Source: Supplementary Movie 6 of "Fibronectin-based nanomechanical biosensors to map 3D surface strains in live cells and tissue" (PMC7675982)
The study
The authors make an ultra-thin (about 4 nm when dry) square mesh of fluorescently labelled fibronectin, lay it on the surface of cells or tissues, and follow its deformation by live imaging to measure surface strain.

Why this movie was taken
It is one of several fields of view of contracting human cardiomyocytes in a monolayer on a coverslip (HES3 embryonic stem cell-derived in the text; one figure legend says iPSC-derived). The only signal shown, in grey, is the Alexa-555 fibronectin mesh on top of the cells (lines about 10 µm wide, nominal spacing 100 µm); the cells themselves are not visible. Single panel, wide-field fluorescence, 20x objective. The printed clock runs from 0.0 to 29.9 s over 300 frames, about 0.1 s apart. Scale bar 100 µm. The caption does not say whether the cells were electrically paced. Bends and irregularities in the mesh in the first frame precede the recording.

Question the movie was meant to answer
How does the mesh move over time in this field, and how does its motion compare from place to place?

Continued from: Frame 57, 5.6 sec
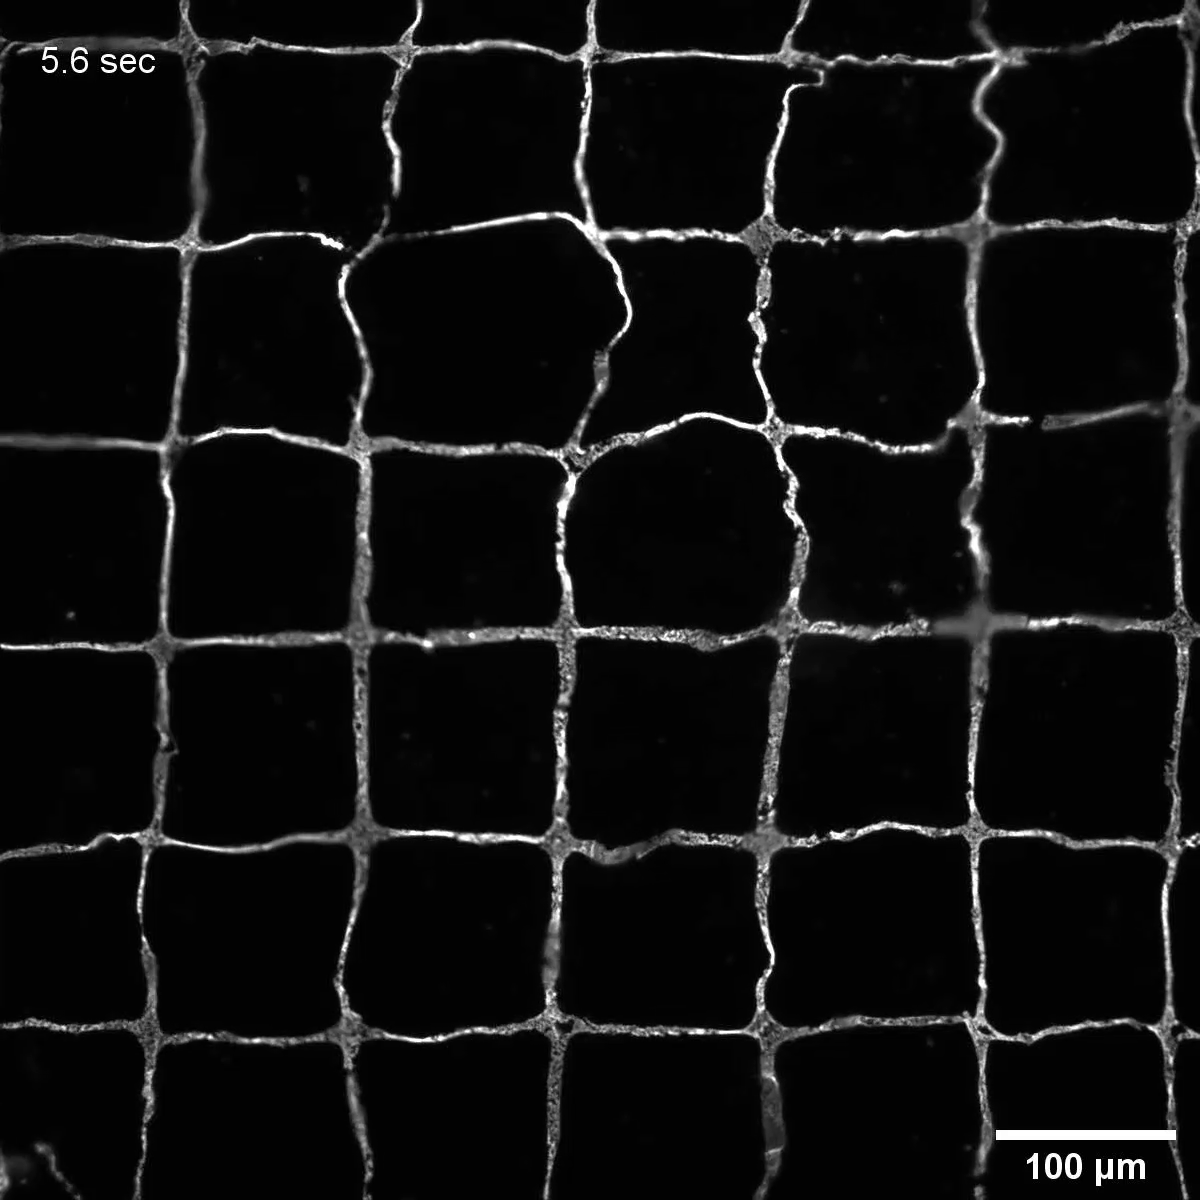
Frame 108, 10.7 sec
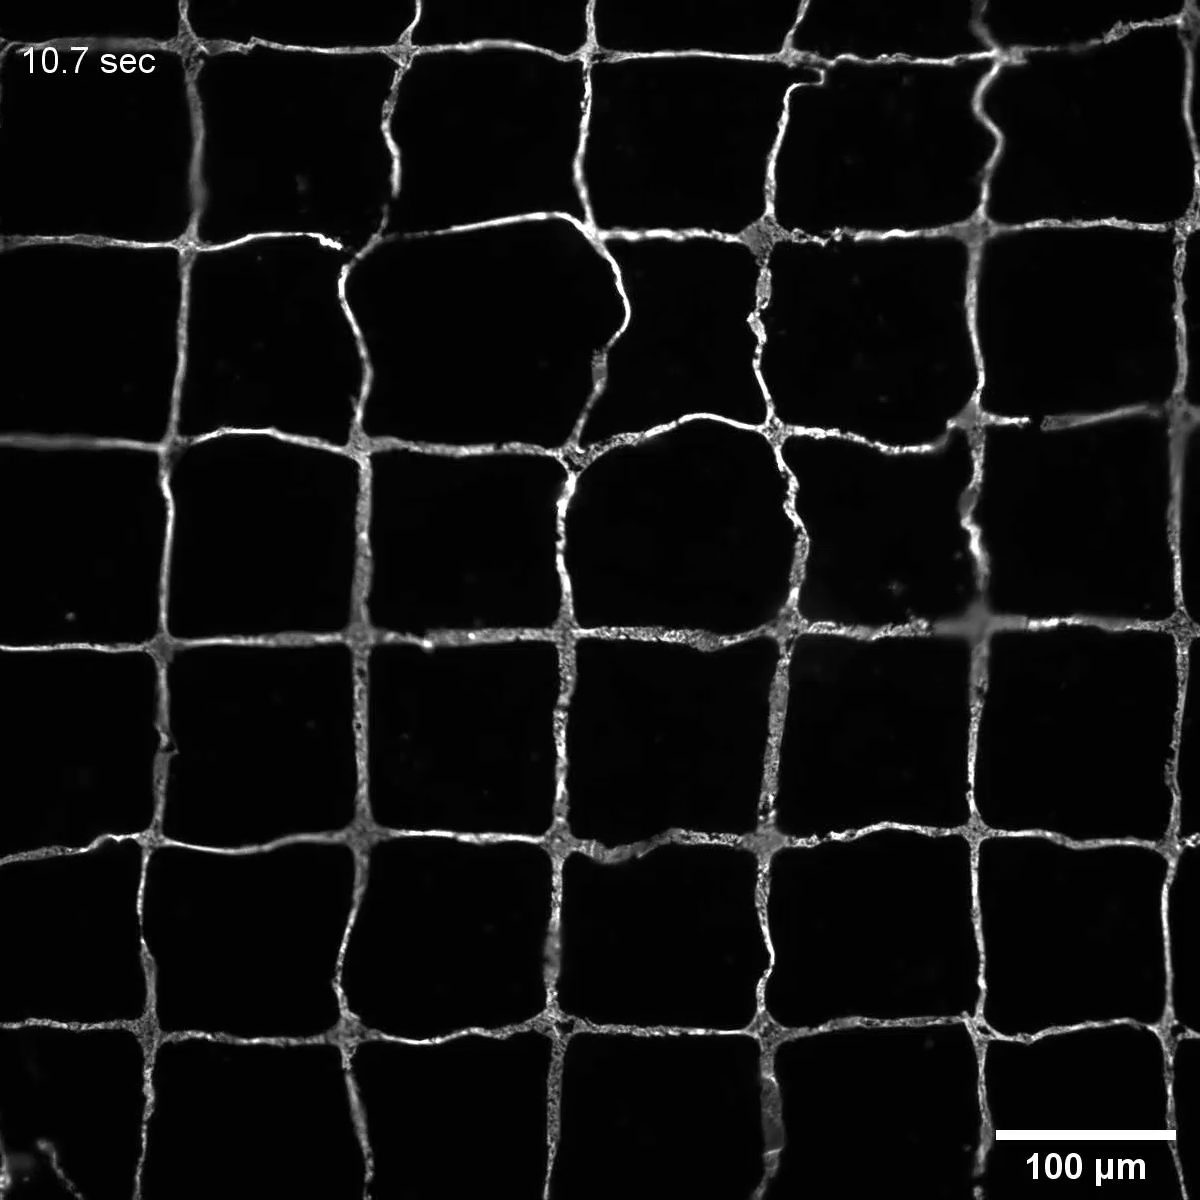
The cardiomyocytes of the upper sheet keep beating with the same stroke, but the lower-left group is following them erratically. Of the seven upper beats since 5.6 s, it contracts fully on only three. At about 6.3 s the surface beside it, in the fifth row, moves about 2 µm while the bottom-left junctions do not contract and are drawn slightly toward it, as passive tissue would be; the corner then stays silent until 7.1 s, a 2 s pause. After the upper beat at 9.9 s the fifth-row patch moves first and the corner contracts about 0.3 s late.

A response that is late on one beat and absent on another fits slow, failing conduction into this region better than uniformly weak cells. Poor gap-junction coupling or slow recovery could cause it; no electrical signal is shown. At this moment the lower left is relaxing as the upper sheet begins to contract.

Upper intervals still vary, from about 0.6 to 0.8 s, and average 0.73 s. The far strand of the distorted square stays out for about 0.2 s, returns roughly 4 µm over 0.3 to 0.4 s, then starts outward again. Resting positions and the gap in the broken link are unchanged, so there is no sign of fatigue or accumulating contracture.

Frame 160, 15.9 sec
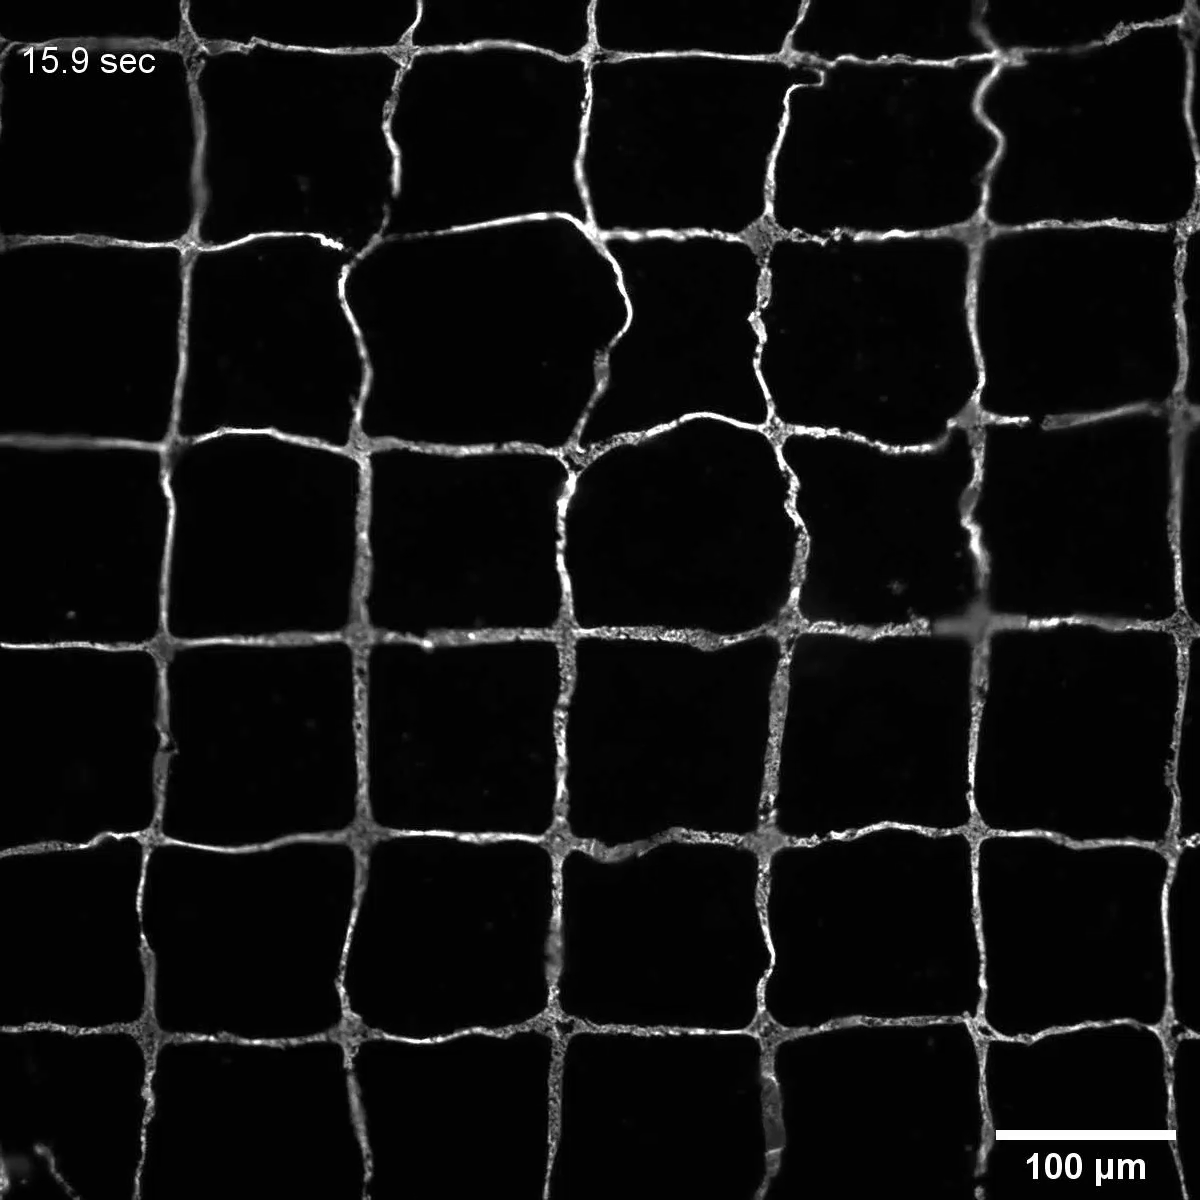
The cardiomyocytes have settled into a regular pattern: the lower-left group now contracts on exactly every second beat of the upper sheet. Its contractions near 11.6, 13.1 and 14.5 s each follow an upper beat by less than 0.1 s, and another is starting now. The upper intervals have become more even over these seven cycles, mostly 0.7 to 0.8 s, and the erratic delays seen earlier have gone. Steadier intervals probably give the lower-left cells the same recovery time before each alternate beat, which would stabilise a 2:1 response.

The far strand of the distorted square stays displaced for about 0.2 s, returns about 4 µm over roughly 0.3 s, then is pulled out by about 2.5 µm in a single 0.1 s step. This faster outstroke supports reading it as active shortening in neighbouring cells, and the slower return as relaxation, which in cardiomyocytes is generally limited by calcium removal and crossbridge detachment. Frames 0.1 s apart cannot give true velocities.

The resting layout has not drifted. Third- and fourth-row junctions toward the left move 1 to 2 µm or less, so that zone lies between the two rhythms and is probably anchored or balanced between pulls.

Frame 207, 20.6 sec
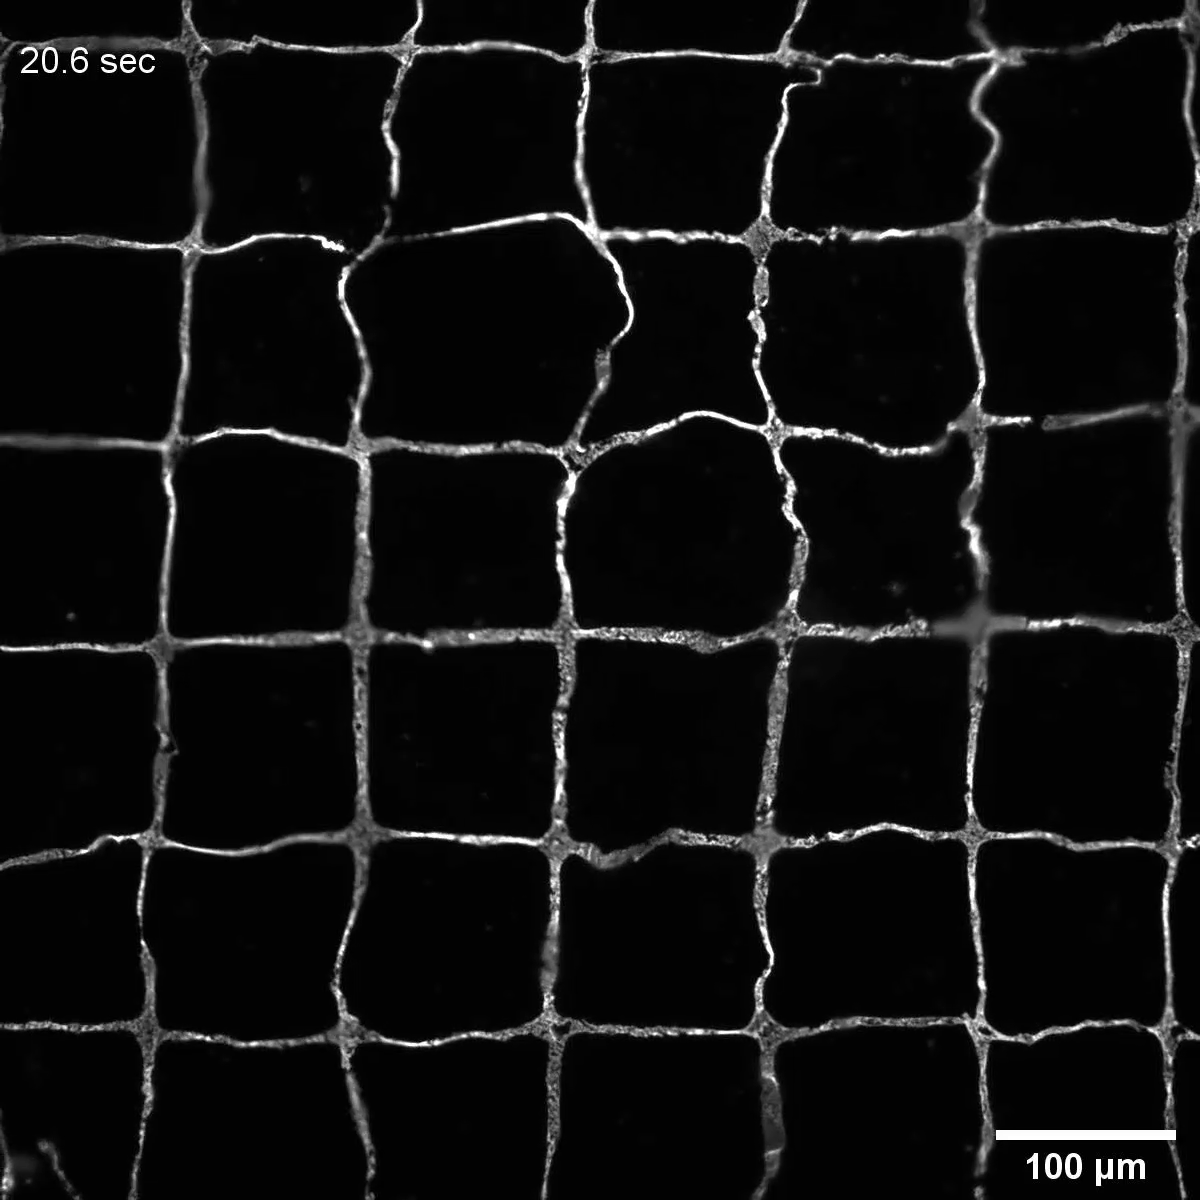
The cardiomyocytes keep the same stroke and the same 2:1 pattern: six more upper beats have begun, and the lower-left group has contracted on alternate ones, near 17.5, 18.9 and now 20.4 s. In the present beat its bottom-row junctions lie 2 to 3 µm from rest, close to their full excursion.

The order within this upper beat is shortening first along the two columns right of the distorted square, then a pull across them. The top two junctions of the nearer column approach within about 0.1 to 0.2 s, then both slide about 1.5 µm toward the square while its far strand is still held out. The cells at the left probably stay contracted longer and drag their neighbours as these begin to weaken.

The column beside the broken link is already relaxing in this frame: its top junction rises about 1 µm and the junction beside the link drops about 1.5 µm in the last 0.1 s. The right side therefore relaxes before the left, as in the first beat, so the difference is probably a stable feature of contraction duration or load. The bends, broken link and gap are preserved.

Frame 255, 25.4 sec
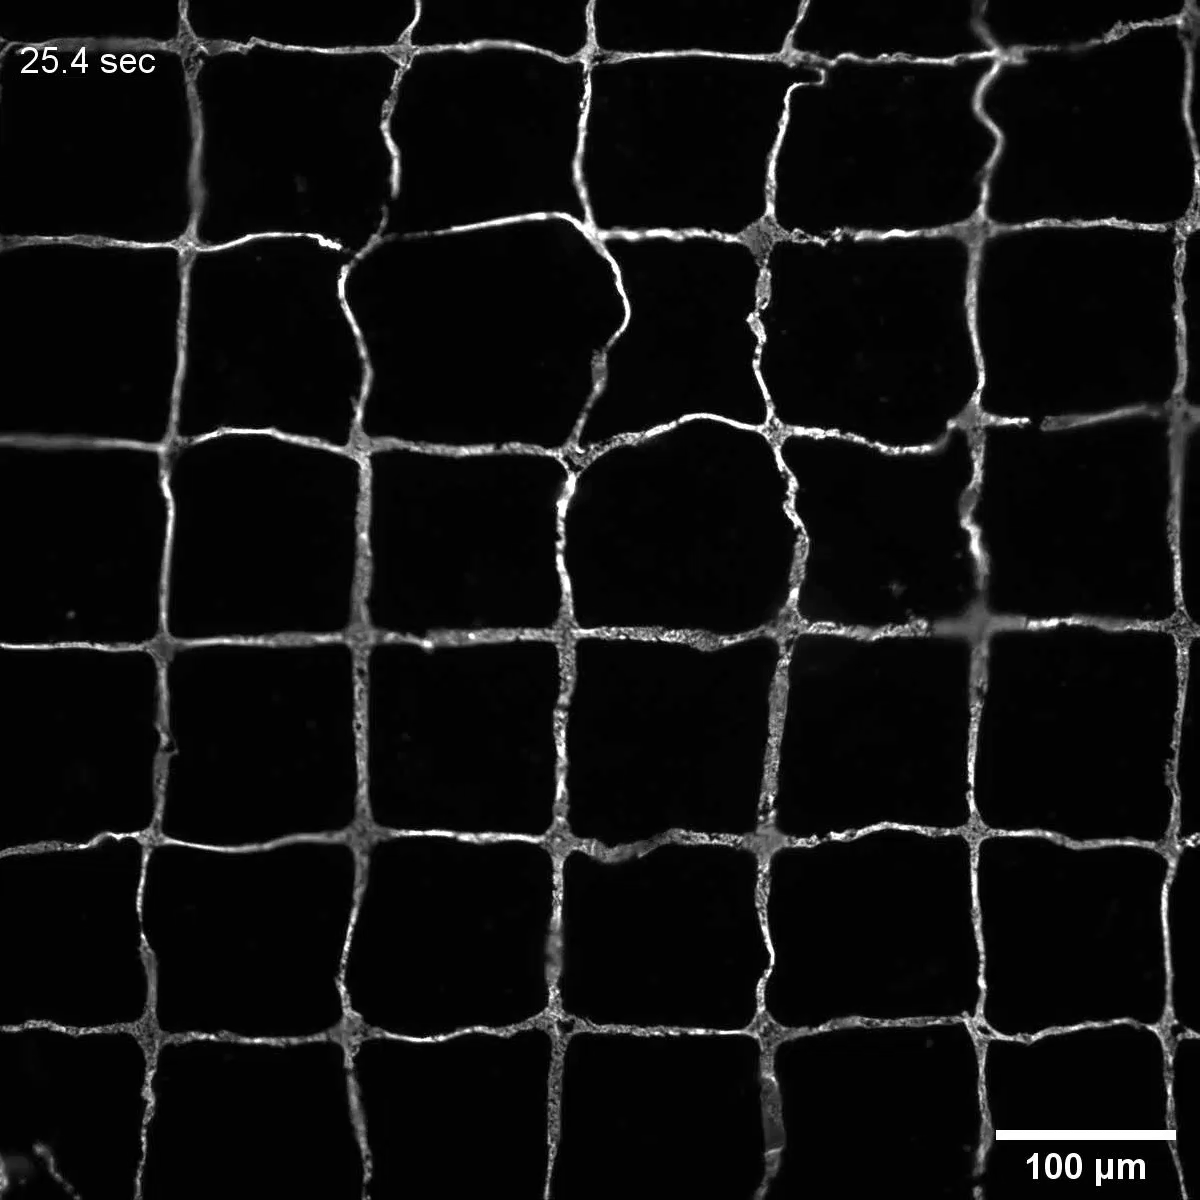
The cardiomyocytes of the upper sheet are starting the seventh beat since the last frame, and the right side is leading. The top junction of the column beside the broken link has already made about 60% of its downward stroke, the far strand of the distorted square about 40%, and the upper-left junctions only about 20%. Averaged over the recording, the right reaches mid-stroke about 0.06 s before the upper left and 0.03 s before the strand. That lag is too long for ordinary conduction over this distance, so the upper-left surface probably moves late because neighbours must first take up load, or because its cells shorten more slowly.

The lower-left group has contracted near 21.9, 23.3 and 24.8 s, again on alternate upper beats, and has just come back to rest. It is therefore an active patch with half the upper rate and not a weak copy of it. Its resting phase explains why bottom-row junctions now sit 2 to 3 µm from where they were at 20.6 s.

Upper intervals have been nearly constant at about 0.73 s. The bends, broken link and gap are preserved, so the tissue still recovers its resting shape each time.

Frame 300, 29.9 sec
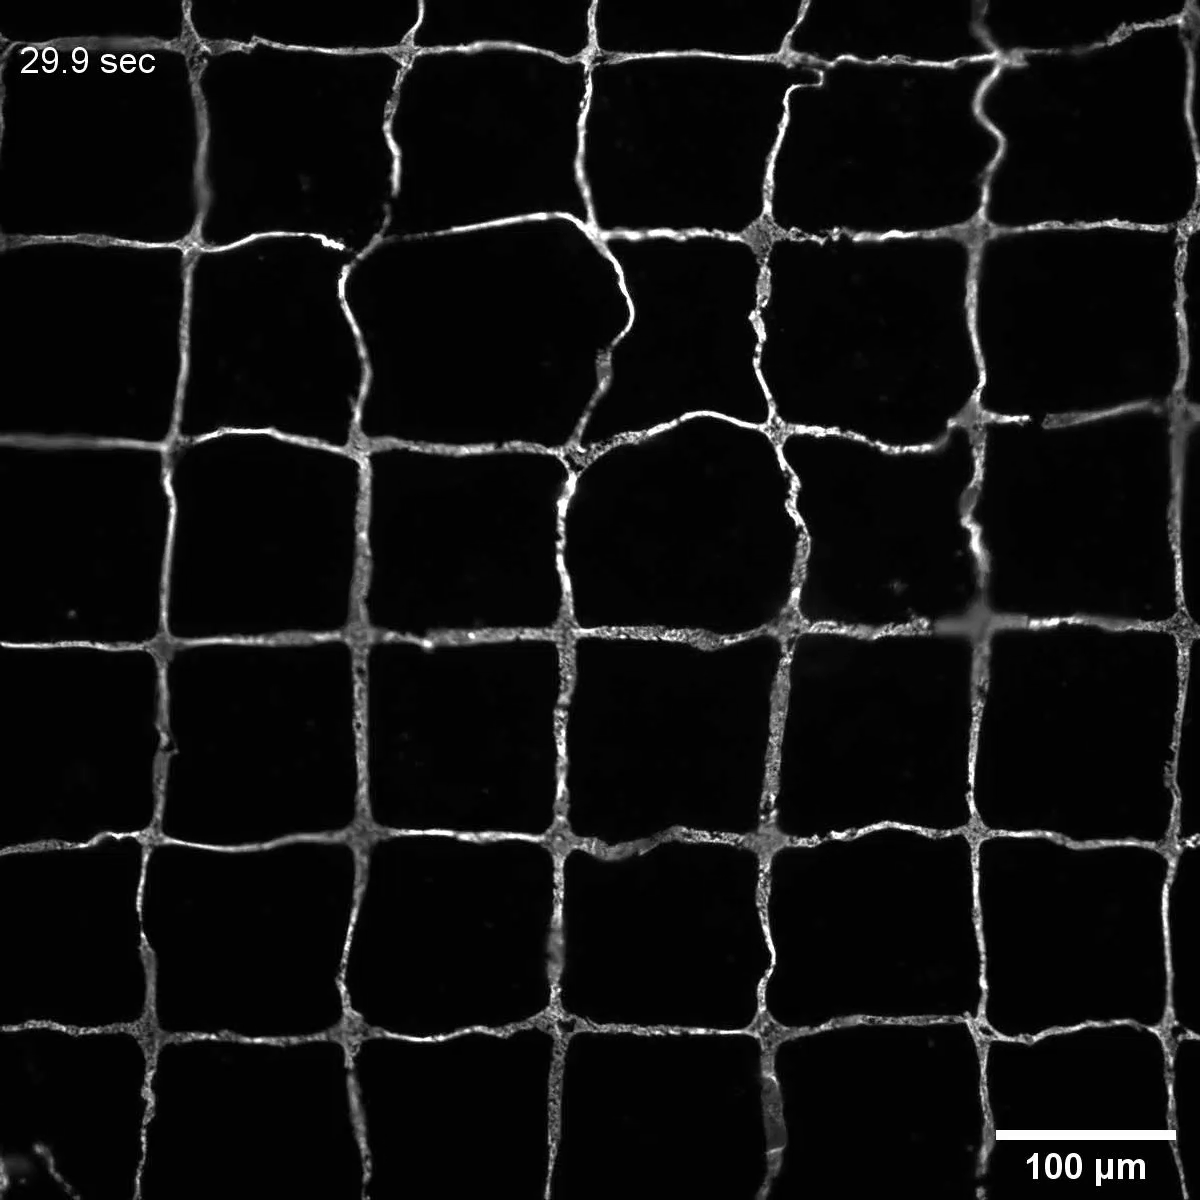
The cardiomyocytes end the recording with a new upper contraction under way and no sign of fatigue: about 42 upper beats have begun, against 20 contractions of the lower-left corner. In this last interval the corner contracted near 26.3, 27.7 and 29.2 s, always with alternate upper beats. It has returned to rest and is not moving as the present upper beat rises, so the two rhythms remain locked at two to one.

In this last cycle the far strand of the distorted square stays out for about 0.1 s, relaxes back about 4 µm over 0.3 s, rests briefly, then is pulled out again within 0.2 s. In the column beside the broken link, the second- and third-row junctions have approached each other by nearly 4% in the same 0.2 s. These cells probably shorten mainly along the column, whereas those beside the square shorten across it, so myofibril direction may differ between them.

The upper stroke is as large as at the start, and most junctions cycle about the same position to within a fraction of a micrometre. Strain is patchy but repeatable; its cellular cause, and the reason the lower left skips beats, cannot be identified from the mesh alone.

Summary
Human cardiomyocytes in this sheet beat in two linked rhythms, and the fibronectin mesh reports both. In cardiomyocytes generally, calcium release lets sarcomeres shorten, calcium removal ends the contraction, and cell junctions pass the pull to neighbours. The upper sheet and right side contract about 42 times in 30 s, near 1.36 Hz. The lower-left surface contracts only 20 times: erratically during the first 10 s, then on exactly every second upper beat (0.68 Hz).

Upper intervals range from about 0.6 to 0.8 s at first and settle near 0.73 s after 11 s. Within each upper beat the right side starts about 0.06 s before the upper left and relaxes up to 0.1 s earlier. The distorted square is stretched each time, probably by stronger neighbours. The stroke keeps its size to 29.9 s, and most junctions keep their mean position to a fraction of a micrometre, so deformation is recoverable, without visible fatigue or contracture.

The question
The mesh moves rhythmically in time and unevenly in space, and the movie answers both parts for in-plane motion. Upper and right-hand junctions typically move 2 to 4 µm per beat, and the bowed strand about 4 µm. Neighbouring links shorten by up to about 4% or lengthen by up to 3% at the same moment. Fourth-row junctions toward the left move about 1 µm or less. Lower-left junctions move 2 to 3 µm, comparable with the upper sheet, but at half its rate. Blurred junctions, 0.1 s sampling and unseen cells prevent a full strain map or a clean separation of active shortening from passive pulling.

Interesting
1. The lower left follows only alternate upper beats. Before this locks in, the corner contracts late (0.5 and 10.3 s) or not at all (6.3 s) while the fifth-row patch beside it still moves. I am sure of the 2:1 rhythm and moderately sure that failing conduction causes it; such block has been imaged in paced stem cell-derived sheets [PMC6610482]. Calcium alternans is the main alternative. Another field of the study (Supplementary Movie 7) also holds areas at about 0.65 Hz beside areas at about 1.3 Hz. Voltage mapping across the border would test it.

2. Upper beat intervals vary, while the contracted phase stays near 0.3 to 0.4 s, so mainly the rest changes. This suggests spontaneous pacemaking or missed pacing capture. I am sure of the variation, not of its cause. Recording with and without pacing would test it.

3. The right starts and relaxes before the left, and the square lengthens while tissue beside it shortens. The lag far exceeds conduction time at about 0.2 m/s [PMC7511828]; uneven adhesion to the rigid coverslip, which gives patch-to-patch differences in similar monolayers [PMC9299844], could explain it. Confidence is moderate. Sarcomere imaging under the mesh, or the same sheet on a soft gel, would test it.

